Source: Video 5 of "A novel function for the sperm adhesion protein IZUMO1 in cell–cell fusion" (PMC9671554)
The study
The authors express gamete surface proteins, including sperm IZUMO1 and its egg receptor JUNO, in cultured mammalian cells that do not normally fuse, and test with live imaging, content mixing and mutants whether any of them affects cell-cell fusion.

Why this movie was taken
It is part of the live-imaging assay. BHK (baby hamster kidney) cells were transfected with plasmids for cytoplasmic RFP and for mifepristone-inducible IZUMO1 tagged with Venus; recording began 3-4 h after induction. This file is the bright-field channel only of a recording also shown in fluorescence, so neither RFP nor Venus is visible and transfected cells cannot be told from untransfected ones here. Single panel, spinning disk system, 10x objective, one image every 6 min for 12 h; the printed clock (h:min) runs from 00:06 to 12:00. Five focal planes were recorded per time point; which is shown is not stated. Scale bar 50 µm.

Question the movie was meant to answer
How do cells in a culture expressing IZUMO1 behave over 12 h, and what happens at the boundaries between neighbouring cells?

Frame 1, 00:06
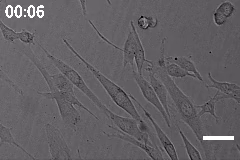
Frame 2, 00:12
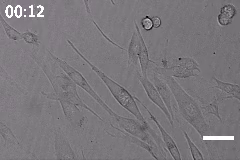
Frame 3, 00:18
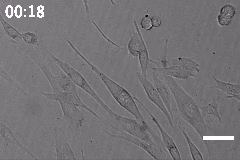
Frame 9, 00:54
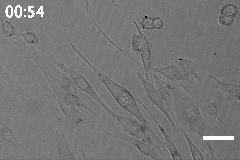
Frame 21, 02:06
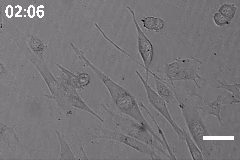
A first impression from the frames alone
A free-standing thin process with no visible nucleus that shortens, regrows and survives for hours: possible anucleate cell fragment. Seen: a narrow, slightly curved process, roughly 50-70 µm long, ends in open substrate at its far end. From about 03:30 to 05:30 both ends look free and no nucleus-bearing swelling appears along it. It still extends: it reaches the upper-centre pair by 00:54, lets go and shortens by 03:36, reaches the plump cell's tail again by 05:48, then runs toward the granular cell of the right-centre bundle by 06:30-07:18 and looks ruffled before fading by 07:54-08:12. Known: cytoplasts and migration-severed fragments can keep motility for hours without a nucleus. Inference: the notes assume this is a process of some cell, but its owner was never identified. It could be a fragment with its own motility, or an arm of the granular cell whose connecting part is too thin or out of focus to see. If it is a fragment that later joins the granular cell, the joining would itself require membrane fusion.

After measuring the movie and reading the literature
Snapped-off cell tail appears to regrow
In one example, a long thin cell process loses its visible connection, lies with both ends open for about two hours with no visible nucleus, then lengthens from its broken end and touches neighbouring cells again.

The deciding test could not be run: no membrane dye, DNA stain or other focal plane is published for 03:30-05:36. What follows is one process in one recording.

Spindle-shaped fibroblast-like cells pull out long thin arms as they crawl. In this field one such arm seems to have been torn off, and the piece stayed active. For most of the first 3.4 hours it is a thread running from an open upper-left tip past the upper-centre pair; at 02:00-02:54 it lines up with a process of a pale nucleated cell. That process shortens into curls, the plump-cell pair separates, and between 03:24 and 03:30 the middle of the thread is lost: contrast falls from -15 grey levels to blank level in one frame.

The gap then stays at blank level in 17 of 17 frames. An eleven-frame average gives -1.0 in the gap and -1.1 on bare substrate, against -11 to -12 with the thread present, and a straight still line of about one fifth that strength would show. The remaining rod, 55-64 µm long and as narrow as the file can resolve, has two open ends, a forked tip at the broken side and no visible nucleus. From about 05:12 the broken end advances, roughly 20 µm in 42 minutes while the other end hardly moves, reaching the plump cell's tail at 05:42. So the first reader's observation holds, except that the object does not vanish at 07:54: four of five focal planes at 7:48 show a flat strip reaching the pale cell.

Best explanation: a severed, still protrusive anucleate tail fragment, about 0.65. Counting against it, the same stretch of thread was already weak in frames 2-5 and clear minutes later, so a real link may be hard to see at 10x, NA 0.40 and 1.6 µm per pixel. A residual thin tether is the main rival, about 0.28. What broke the thread is inferred, not seen.

Rejoining is untested. The far tip moves about 24 µm toward the bundle after contact, but a faint strip later reaches back to the old position, and the bridging segment lies where the plump cell's tail had been. The rod has no detectable Venus, so nothing links it to IZUMO1.

The paper's text, as searched, and Fig. 3 do not mention it. Active nucleus-free cytoplasm is well known, and severed worm axons rejoin through EFF-1. No second case was seen in the one independent field, sampled at 32 of 120 frames.

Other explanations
1. Arm still joined to a nucleated cell by a thread too thin to see (nanotube or retraction fibre): about 0.28. For: NA 0.40, 10x, 1.6 µm per px; the thread had thinned; weak stretch in frames 2-5 that came back; regrowth along nearly the same line. Against: gap equals blank for 17 of 17 frames and in averages; forked end that wanders sideways. Untested by membrane dye or other planes.
2. Connecting part merely out of focus: about 0.04. Against: the stretch is visible at frame 34 and again at 57-60, and body contrast is not reduced in between (-25 against -18 to -24 before). The plane does wander later (frames 79-88), so this is not zero.
3. Inert debris or fibre: under 0.02. Against: it retracts, forks, lengthens and later ruffles.
4. Thin nucleated cell with unseen nucleus: under 0.02. Against: about 1.5 px wide in the 17-frame mean.
5. After 05:42, contact only, or a neighbour's process growing over or beside it, instead of rejoining: at least as likely as rejoining. The segment at frames 64-66 lies where the plump cell's tail lay at frame 58.

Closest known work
Nearest opened: PMC7500557 (keyword passages): enucleated REF52 and HT1080 cytoplasts keep their mechanics; it cites earlier work that the nucleus is dispensable for polarity and 1D/2D migration. Same: nucleus-free mammalian cytoplasm stays active. Differs: drug-and-spin enucleation, whole cytoplasts. Left as new: only one instance of an apparent spontaneous break and regrowth of a thin BHK process.
PMC2645504 (opened at passages): model of crawling-driven tearing of cells; cites moving keratocyte fragments. Differs: theory, mainly Dictyostelium.
PMC10167995 (opened at passages): severed C. elegans axon pieces reconnect and fuse through EFF-1. Closest to the possible rejoining. Differs: the cell-body side regrows and continuity is tested; here the fragment side lengthens and continuity is untested.
PMC4552846 (not opened; abstract): needle-cut anucleate fragments bleb.
PMC13419584 (not opened; abstract): motile neutrophil cytoplasts in lung capillaries.
PMC7617726 (not opened; abstract): migrasomes on retraction fibres; vesicles, not a motile rod.
Older work on moving fragments of cultured fibroblasts is recalled from memory, not retrieved.

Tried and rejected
Threshold length tracking: usable only when the rod is clear of cells; discarded at frames 8, 12, 16, 31, 33-34, 59-61 and after 72. First script failed on the scale-bar threshold and was rerun. The early shift of the upper-left tip (frames 1-20) coincides with about 4 px field drift and is not counted as retraction. My first statement that the thread was continuous from frame 1 was withdrawn: frames 2-5 read only -4.2 to -6.3 where measured weak. Venus along the rod, frames 35-51: 0.40 on, 0.36 off, against about 20 for a dim positive cell; this cannot test a link to an unlabelled cell. No RFP is shown for this field in the files opened. Video 3 bright field correlates 0.92-0.93 with the main movie and was used only to lower compression noise. Video 6 covers 7:48 only, after re-contact. Searches on tail breakage, fragment rejoining and neural-crest fragments gave no direct match; weak evidence of absence.

